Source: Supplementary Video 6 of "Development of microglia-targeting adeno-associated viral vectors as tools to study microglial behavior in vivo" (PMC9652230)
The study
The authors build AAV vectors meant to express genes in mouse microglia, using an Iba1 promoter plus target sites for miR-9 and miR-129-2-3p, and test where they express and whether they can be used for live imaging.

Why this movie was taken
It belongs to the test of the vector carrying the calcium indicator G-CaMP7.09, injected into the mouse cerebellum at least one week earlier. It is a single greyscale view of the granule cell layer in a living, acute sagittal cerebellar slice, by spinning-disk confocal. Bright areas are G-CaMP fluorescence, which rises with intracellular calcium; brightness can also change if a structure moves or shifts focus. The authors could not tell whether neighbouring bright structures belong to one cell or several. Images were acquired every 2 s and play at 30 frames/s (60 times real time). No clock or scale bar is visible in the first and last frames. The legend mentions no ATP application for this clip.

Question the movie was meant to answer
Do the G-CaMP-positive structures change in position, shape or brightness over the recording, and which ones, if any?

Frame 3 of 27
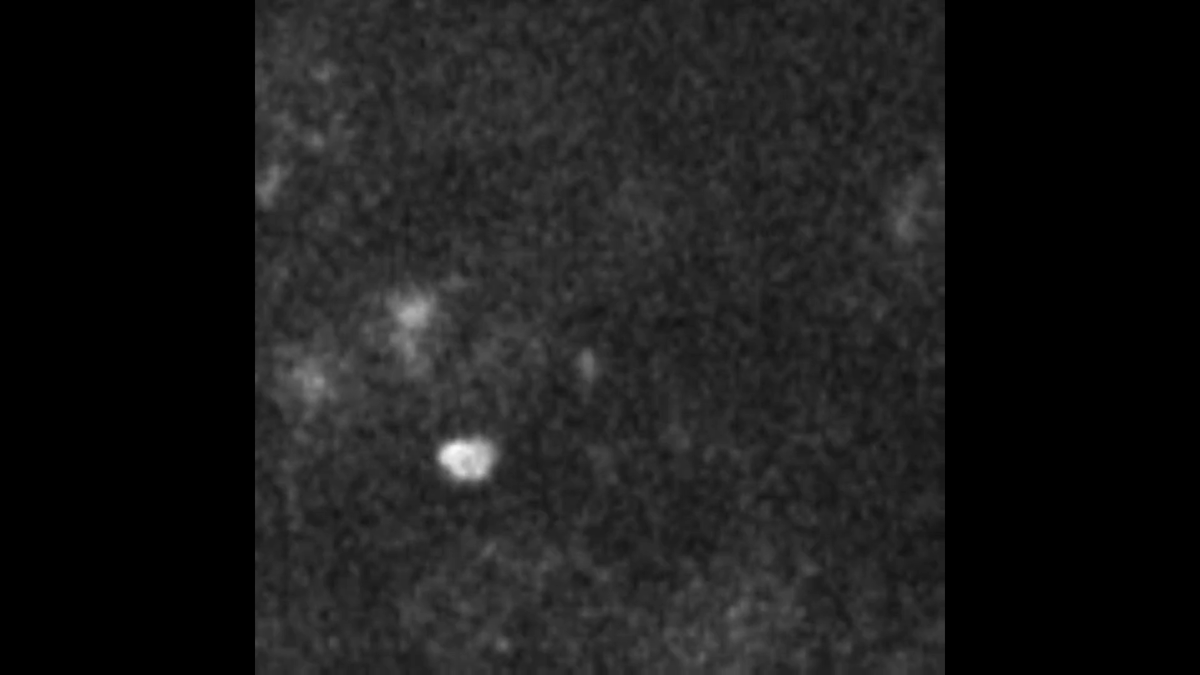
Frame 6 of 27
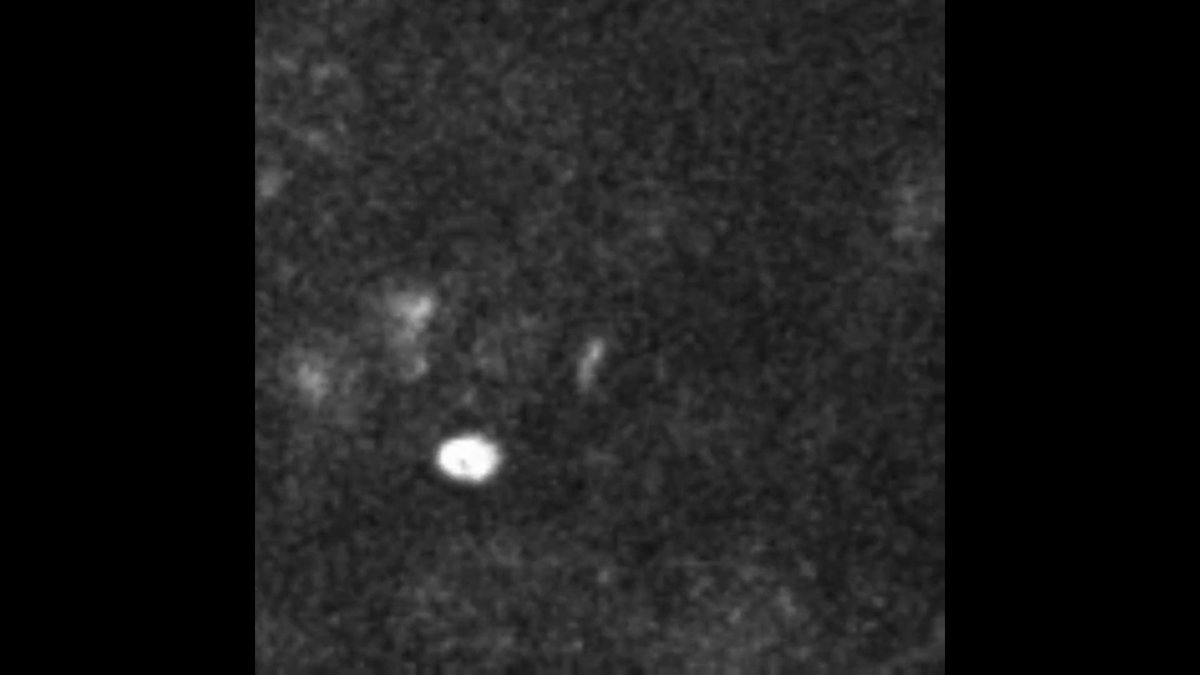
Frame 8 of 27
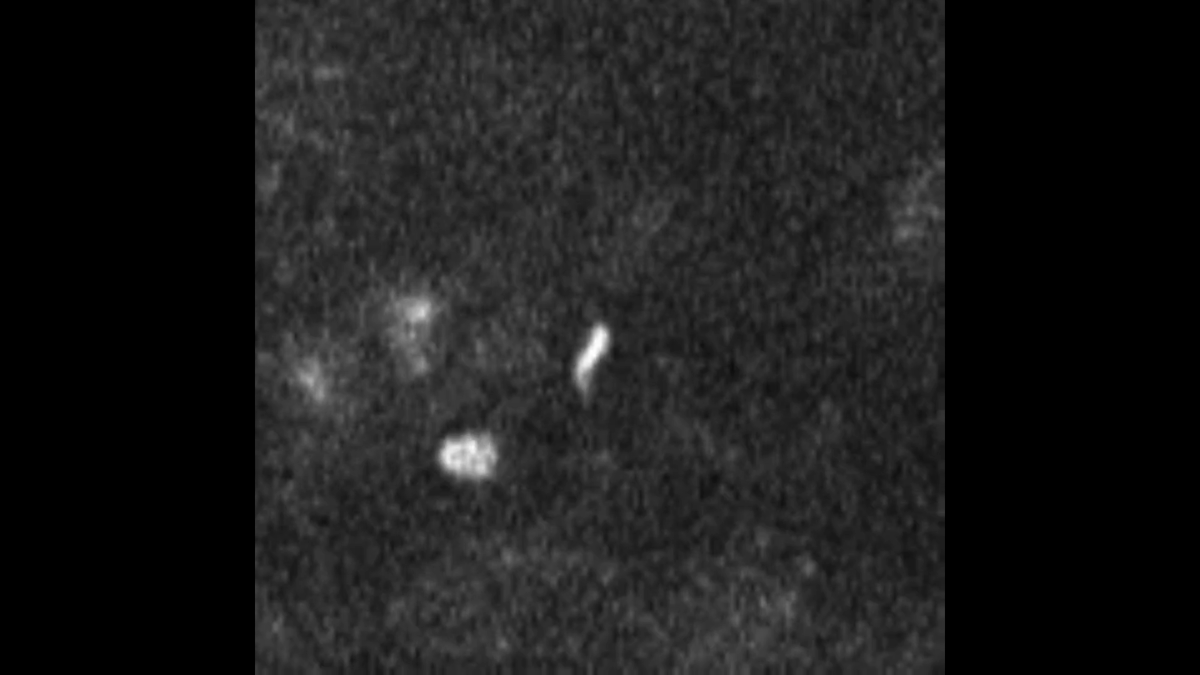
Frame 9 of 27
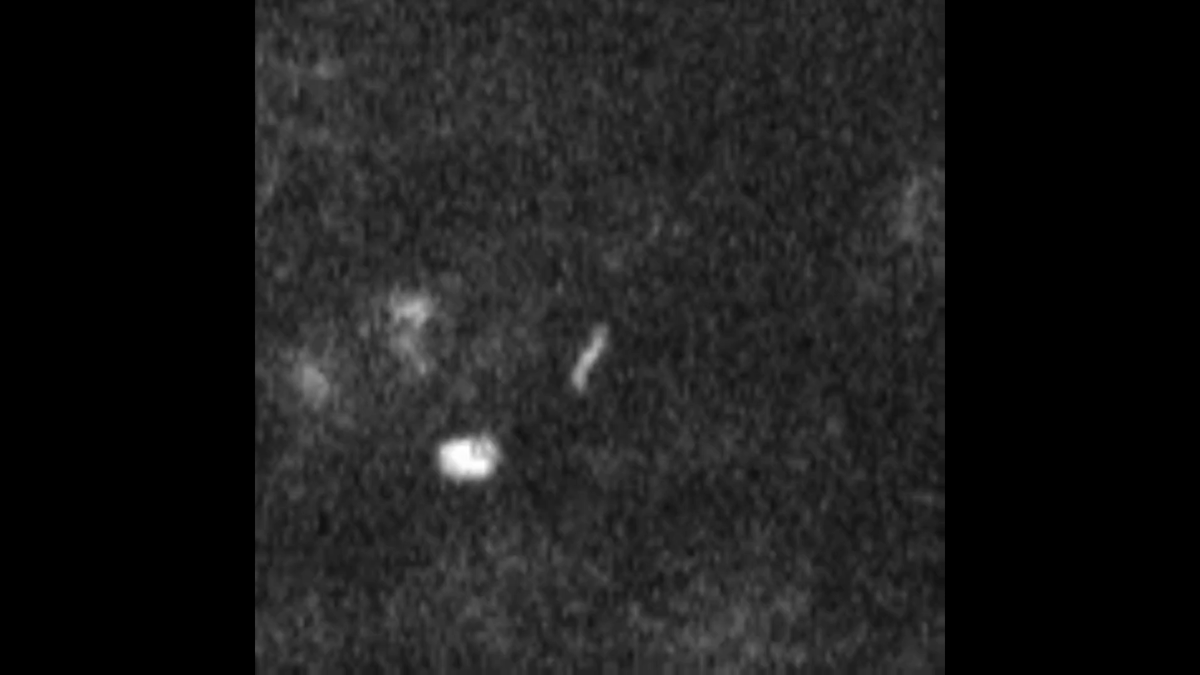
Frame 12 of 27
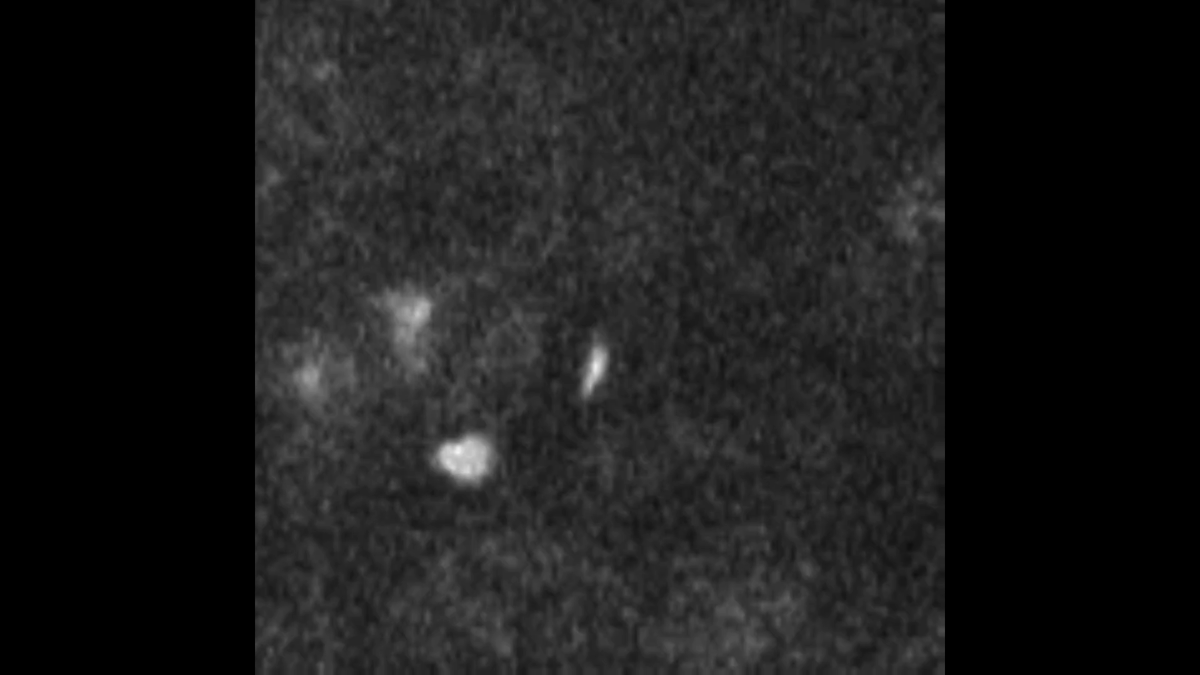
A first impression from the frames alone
The strand opens out of a spot and closes back to a spot at nearly the same site, as if pivoting through the focal plane. Seen: it begins as a small dim spot (frames 2-4), opens at both ends into a strand (frames 5-8), rotates more upright while sliding (frames 10-15), then closes to a spot (frames 18-27) displaced from the first spot by only a small fraction of strand length. The strand lay on both sides of that site. Inference: growth and retraction from an in-plane base should be one-sided. A stiff process, loop or cell fragment that crosses the plane and tilts into and out of it would look like this, and would explain the apparent strand loss within seconds without very fast retraction. Against a plain rigid tilt: the early spot is dim and the late spot bright, so calcium or sensor content must also differ, or the two spots are different optical sections. Whisking or swinging of a microglial process is a guess, not shown.

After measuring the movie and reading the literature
Microglial strand opens both ways, closes toward one end
In one recording, a short glowing piece of what is probably a brain immune cell grows from a faint dot into a strand and shrinks back to a bright dot nearby, but it closes from one end only, so a simple stick swinging about one point does not fit.

What cannot be shown comes first. This is one event in one plane, without depth imaging or a calcium-insensitive colour, so crossing of the focal plane is untested. The full cycle was found in 0 of 5 other movies.

Microglia constantly extend, bend and withdraw fine processes (established knowledge). In a thin optical section, a process crossing the plane looks like a spot, and one lying in it looks like a strand. The first reader proposed this for an isolated strand opening from and closing to nearly one site.

The event is real. Neighbours drift about 2 display pixels, background is constant and successive noise is independent. The strand grows from 28 px (frame 3) to 62 px (frame 9) and falls to 24 px by frame 20. Opening is two-sided: between frames 3 and 5 the ends move 16.5 and 13.9 px, though brightening may exaggerate this. The strand turns from about 64 to 78 degrees and shifts 10 px.

Closing differs. From frame 16 to 20 the upper end moves 27 px and the lower 4 px, which meets the reader's own refuting condition for that half. The two spots lie 13 px apart. The best pivot sits 0.60 down the strand in opening and 0.80 in closing; one pivot leaves 6 px scatter. A plain rod tilting about one point does not fit. A flexible or sliding process is still allowed.

Brightness does not settle it. The late spot is broader than the strand and keeps about three quarters of its integrated signal; the early spot has about one third. Signal dips in frames 17-18 and recovers in 19, which neither steady tilt nor steady retraction predicts alone. Frame 8 nearly doubles in amplitude without lengthening, so calcium or depth also changes.

Both other G-CaMP movies show relatives, by eye. In Video 7 a strand becomes a spot and vanishes. In Video 8 a strand appears, reshapes and fades. A search tuned to recover the Video 6 event gave no convincing GFP case, weak negative evidence.

The source paper pictures the event in Fig. 7d as process movement ending in a spot. By eye its panels imply about 4 s per frame, not 2 s, so rates are uncertain twofold. The Supplementary Information PDF was not opened. The same laboratory later wrote that one plane often misses 3D process movement and that calcium and movement are confounded (PMC12461629).

I conclude: ordinary microglial process motility, probably partly through the focal plane, with some true shortening possible at the end. Only the end-by-end description of this event is new.

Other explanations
1. Rigid fixed-length rod tilting about one fixed point: about 7%. Best pivot is 0.60 of the way from the top in opening (frames 3-9) but 0.80 in closing (15-21); one common pivot leaves 6.0 px rms, against noise errors of roughly 0.3-2.5 px per end for frames 3-27. Even the separate fits leave 4.1 and 2.2 px. A sliding or bending rod is not excluded.
2. In-plane retraction toward the lower part in frames 16-20, with material gathering in the spot: about 40% for the closing phase alone, overlapping the main explanation. For: bottom end fixed within 4 px; late spot broader; mean integrated signal about three quarters of the strand's. Against: does not explain the two-sided opening.
3. Calcium or dye change revealing a static strand: about 5% as sole cause. Frames 3-9 do brighten while they lengthen, so part of the apparent opening could be better visibility of existing ends. It does not easily explain slide, rotation and end loss.
4. Stage or focus drift: about 2%. Left blobs keep position and brightness. Against dismissal: the compact body dims from 122 to 72; calcium or bleaching could do this, not separated.
5. Curved sheet or ruffle cut edge-on: about 20% as the specific geometry within the main explanation; not tested.

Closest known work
PMC12461629 (relevant passages opened), same laboratory, 2025, cortical slices: process motion and calcium are hard to separate in GCaMP images; one focal plane often misses 3D movement of a process; extended processes became visible on reaching the plane; GFP z-stacks used instead. Same: general explanation, slice imaging. Differs: cortex, jGCaMP8s, and no end-by-end analysis of a spot-strand-spot cycle in the passages I read. What is left as new: only the end-by-end description of this one event.
PMC9652230 (opened): source, same event.
PMC5783715, PMC7402678, PMC10791787, PMC7982483: search openings only, not opened; on routine process extension and retraction, microglial process calcium, and live imaging.

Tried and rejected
Single-pivot rigid rod: pivot differs between opening and closing. Drift and frame blending. Faint in-plane stalk in averages: none seen by eye. Automated search: first two versions missed the known V6 event and are not used as evidence. The third, relaxed until it found it (frames 3, 9, 27), gave hits in V2 and V3; the six shown look by eye like a static bead, grain or merged objects, so none counts. This negative is weak: processes in GFP movies are larger and merge. V7 and V8 automated hits came from the version that missed V6 with a crude colour conversion; only sequences viewed by eye were used, chosen because they looked relevant. Not run: numerical matching of Fig. 7d panels, as figure pixels were not available to scripts.

